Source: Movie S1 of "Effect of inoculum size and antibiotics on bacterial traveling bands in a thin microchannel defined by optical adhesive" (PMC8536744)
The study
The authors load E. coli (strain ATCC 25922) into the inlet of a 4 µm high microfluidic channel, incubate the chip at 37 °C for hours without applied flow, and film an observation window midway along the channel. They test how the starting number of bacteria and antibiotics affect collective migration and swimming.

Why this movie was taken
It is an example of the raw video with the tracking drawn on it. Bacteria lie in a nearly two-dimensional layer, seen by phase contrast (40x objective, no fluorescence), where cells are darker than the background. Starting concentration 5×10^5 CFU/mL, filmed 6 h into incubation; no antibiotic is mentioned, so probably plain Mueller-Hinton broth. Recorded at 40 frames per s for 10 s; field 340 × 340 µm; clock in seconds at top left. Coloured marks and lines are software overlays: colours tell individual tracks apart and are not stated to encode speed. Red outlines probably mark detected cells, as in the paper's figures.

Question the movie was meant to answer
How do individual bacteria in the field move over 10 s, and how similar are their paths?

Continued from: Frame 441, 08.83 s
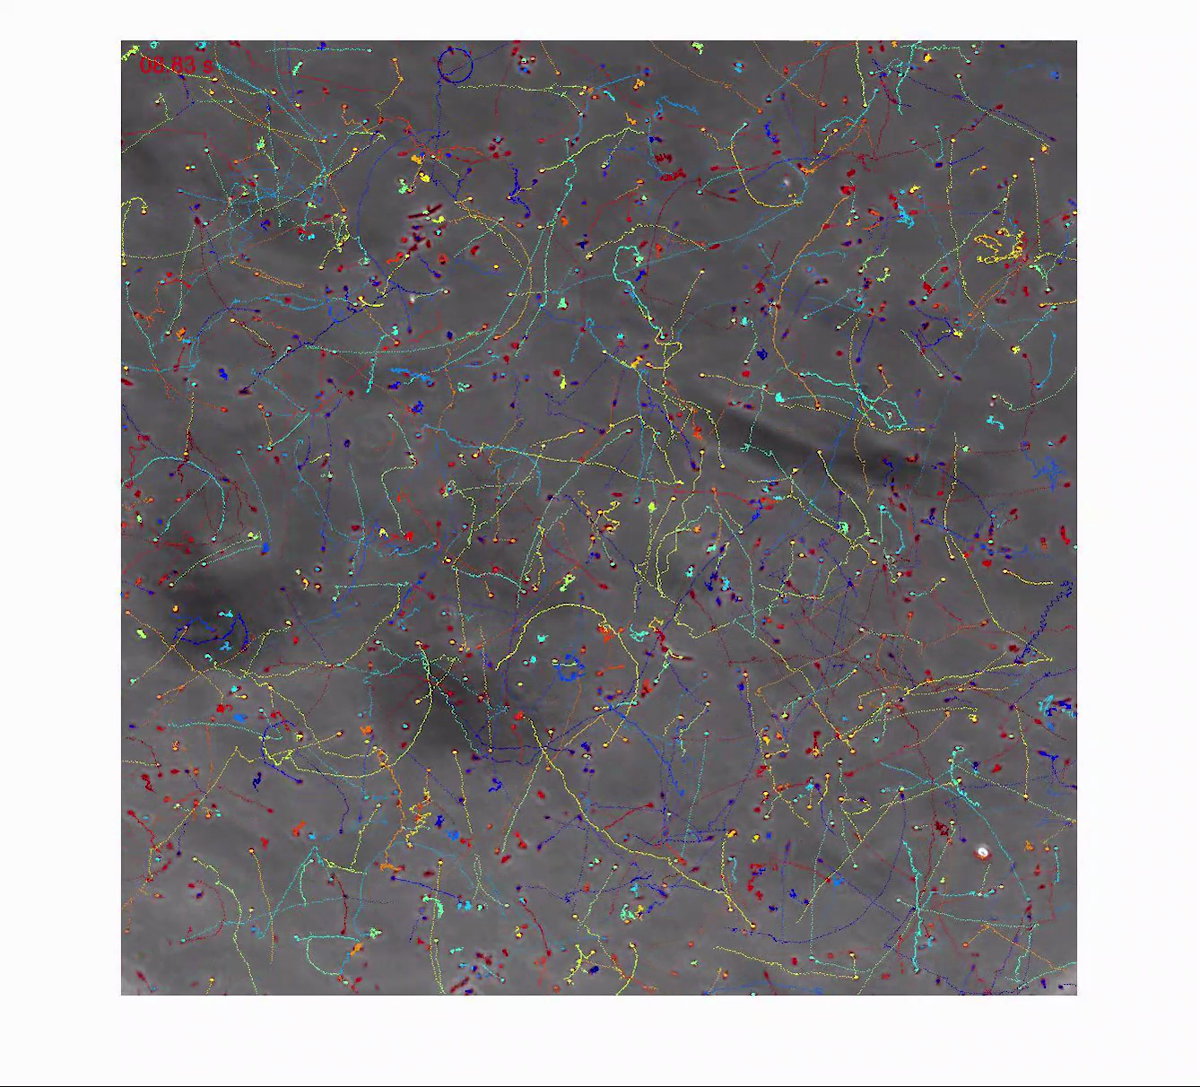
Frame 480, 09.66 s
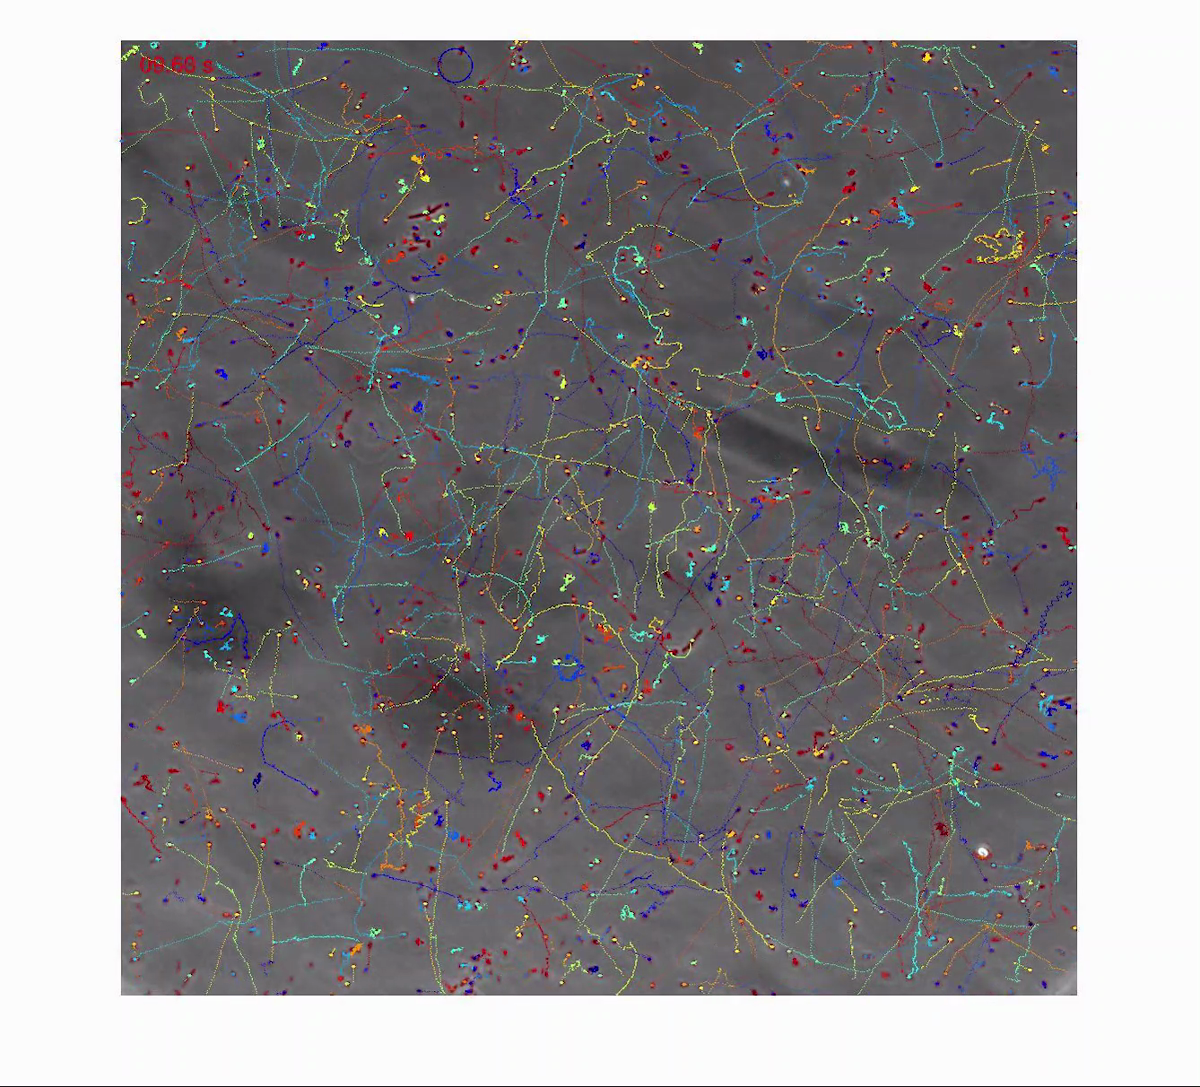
The swimming *E. coli* approach the end of the recording still moving as individuals, with runs, circling and little-travelling cells side by side. Over about 0.78 s (clock about 09.60 s), one swimmer above the dark streak adds roughly 18 µm down the field and another below the streak's left end about 16 µm, near 20 µm/s, probably on intact flagellar bundles. The cell on the long path out of the dark patch keeps its lower-right heading and gains about 10 µm (around 13 µm/s), the same modest pace as before.

The top-edge cell passes over the top of its circle, which neither drifts nor widens, and the two cells of the ragged ring stay local. The zigzag track at the right edge barely extends, so that cell, which crept at about 5 µm/s earlier, now makes little progress and may be partly stuck. The clustered longer rods stay put.

Many paths end or begin through broken linking, yet directions remain mixed throughout. These 10 s show dispersed swimming rather than a visibly aligned band.

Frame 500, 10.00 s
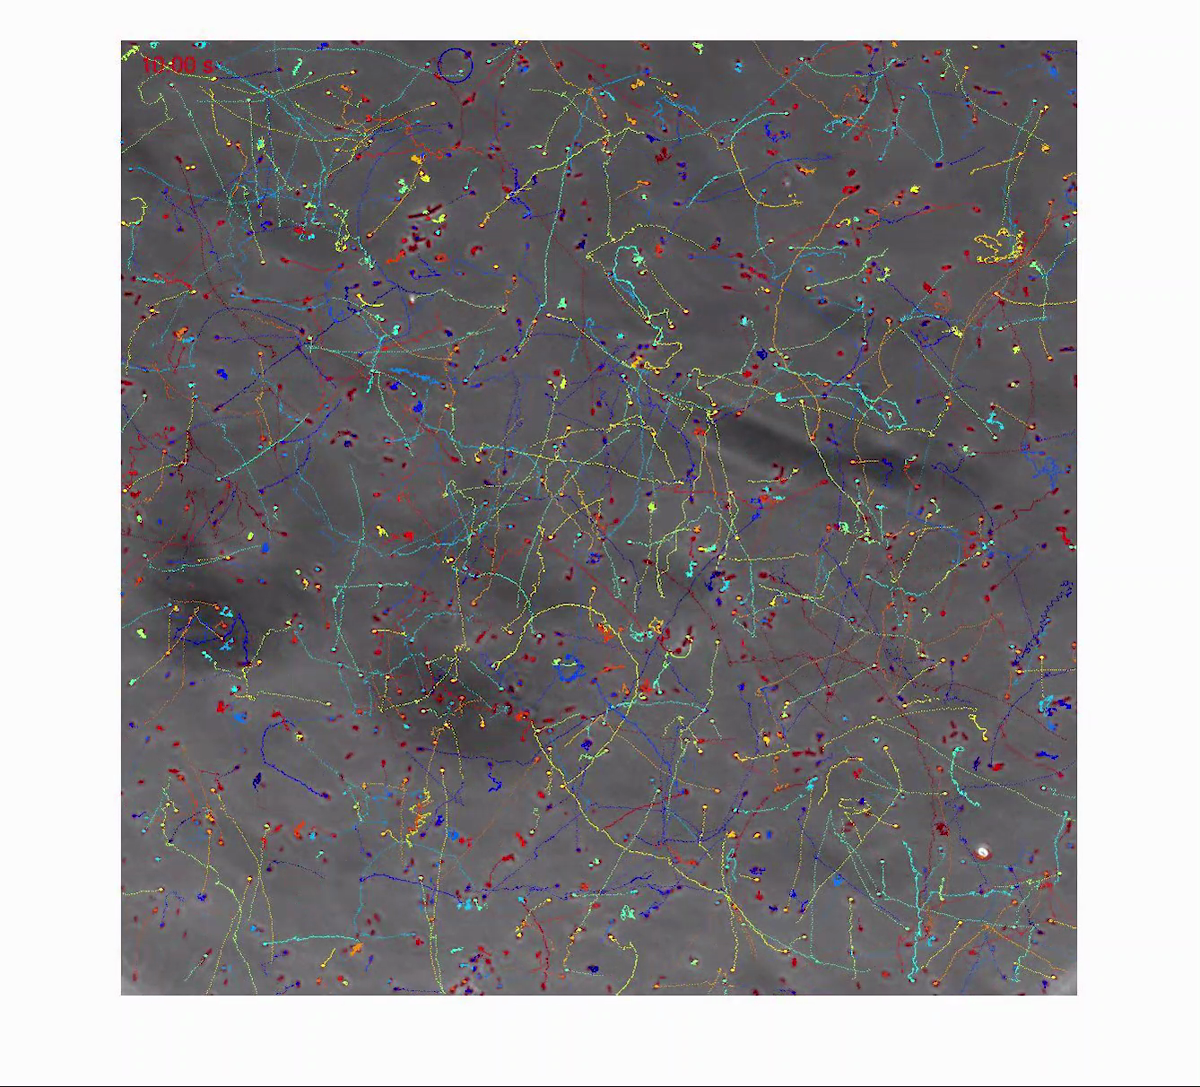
The swimming *E. coli* end the recording as they began, running on separate headings at different speeds. In this last 0.4 s, one cell below the left dark patch runs about 12 µm rightward (near 30 µm/s), probably on an intact flagellar bundle. A cell at the end of a smooth hooked path there gains only 4–5 µm, near 11 µm/s. The long swimmer out of the dark patch adds about 5 µm, or 13 µm/s, still holding the modest pace it has kept for over a second.

The top-edge cell has almost finished its second lap, at about 5 s per lap. The two cells of the ragged ring, the right-edge zigzag cell and the clustered longer rods keep their places. Several long lower-right paths vanish, probably through failed linking.

Across these 10 s, paths are dissimilar: straight, bent, circling or local. Self-propulsion is clear. The swimmers' headings cancel almost completely, with an average velocity well below 1 µm/s against individual speeds near 20, so no band-like migration is under way in this window at this moment.

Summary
*E. coli* cells swim by turning bundled helical flagella. Motor reversals loosen the bundle and redirect the cell, and in a 4 µm gap the walls also bend paths. At 00.03 s roughly 900 separate cells occupy the window, several thousand times more than the loading density predicts, so growth, migration or both had filled it. About half of the cells swim, at about 20 µm/s on average and mostly 10–30 µm/s, while cells that stay put show no drift, so there is no bulk flow. By 02.03 s paths combined straight runs, sharp bends and smooth arcs. One corner in the dark patch at about 2.0 s looked like a tumble, but three cells met there and probably passed straight through while track labels swapped. A cell near the top edge circled clockwise from the first frame, closing a 12 µm circle at about 5.0 s and almost completing a second lap by 10.00 s. Meanwhile a cluster with longer rods never travelled. Fast, slow, circling and local behaviour persisted side by side to the end. Tumbles, wall drag and thrust changes are inferred, because flagella and depth are not visible.

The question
Individuals move independently and their paths are dissimilar: straight, sharply bent, arced, circling or confined to a small patch. Speeds range from near zero to about 35 µm/s. Taken together, the swimmers' headings cancel: their mean velocity over 10 s is well below 1 µm/s, and the small bias in the first second is within what random headings would give. Neighbours more than about 5 µm apart do not share a heading either. So in this window at this moment there is no aligned stream or moving front. This does not rule out a traveling band at another time or place, since a band can pass in minutes and only 10 s at one position were filmed. Tracks often break or swap where cells meet, so long paths favour cells that stay detectable, and sharp corners should not be counted as tumbles one by one.

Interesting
1. The top-edge cell makes about one clockwise lap per 5 s at roughly 7 µm/s, with its body pointing along the radius rather than along its path. I am confident of the laps and of the body angle. I think it is tethered, perhaps by a flagellum stuck to the wall, and not a free wall-circling swimmer, but the tether is unseen. Fluorescently stained flagella would decide this.

2. Smooth arcs bend both clockwise and counterclockwise (07.63 and 08.25 s). Over all long tracks the two senses are about equally common (roughly one in six swimmers each way) and the mean turn is zero. In other work *E. coli* circles in one sense at a single surface (PMC13078776), so an even split fits cells following both facing walls, which cancels overall. Confidence is moderate, since depth is unknown. Three-dimensional tracking could match turning sense to wall.

3. Non-travelling cells, including the longer rods, sit among fast swimmers; a third or more of the cells move slower than 3 µm/s. They could be attached, unflagellated or elongated before division, perhaps forming a sessile subpopulation. I am confident that the clustered rods stay put, but not why. Flagellar staining, a motility-promoter reporter and filming over hours could separate these. Two slow cells with regular zigzag paths, creeping at about 5–10 µm/s, might show strong body wobble against a weak or badly aligned bundle, testable at higher frame rates.

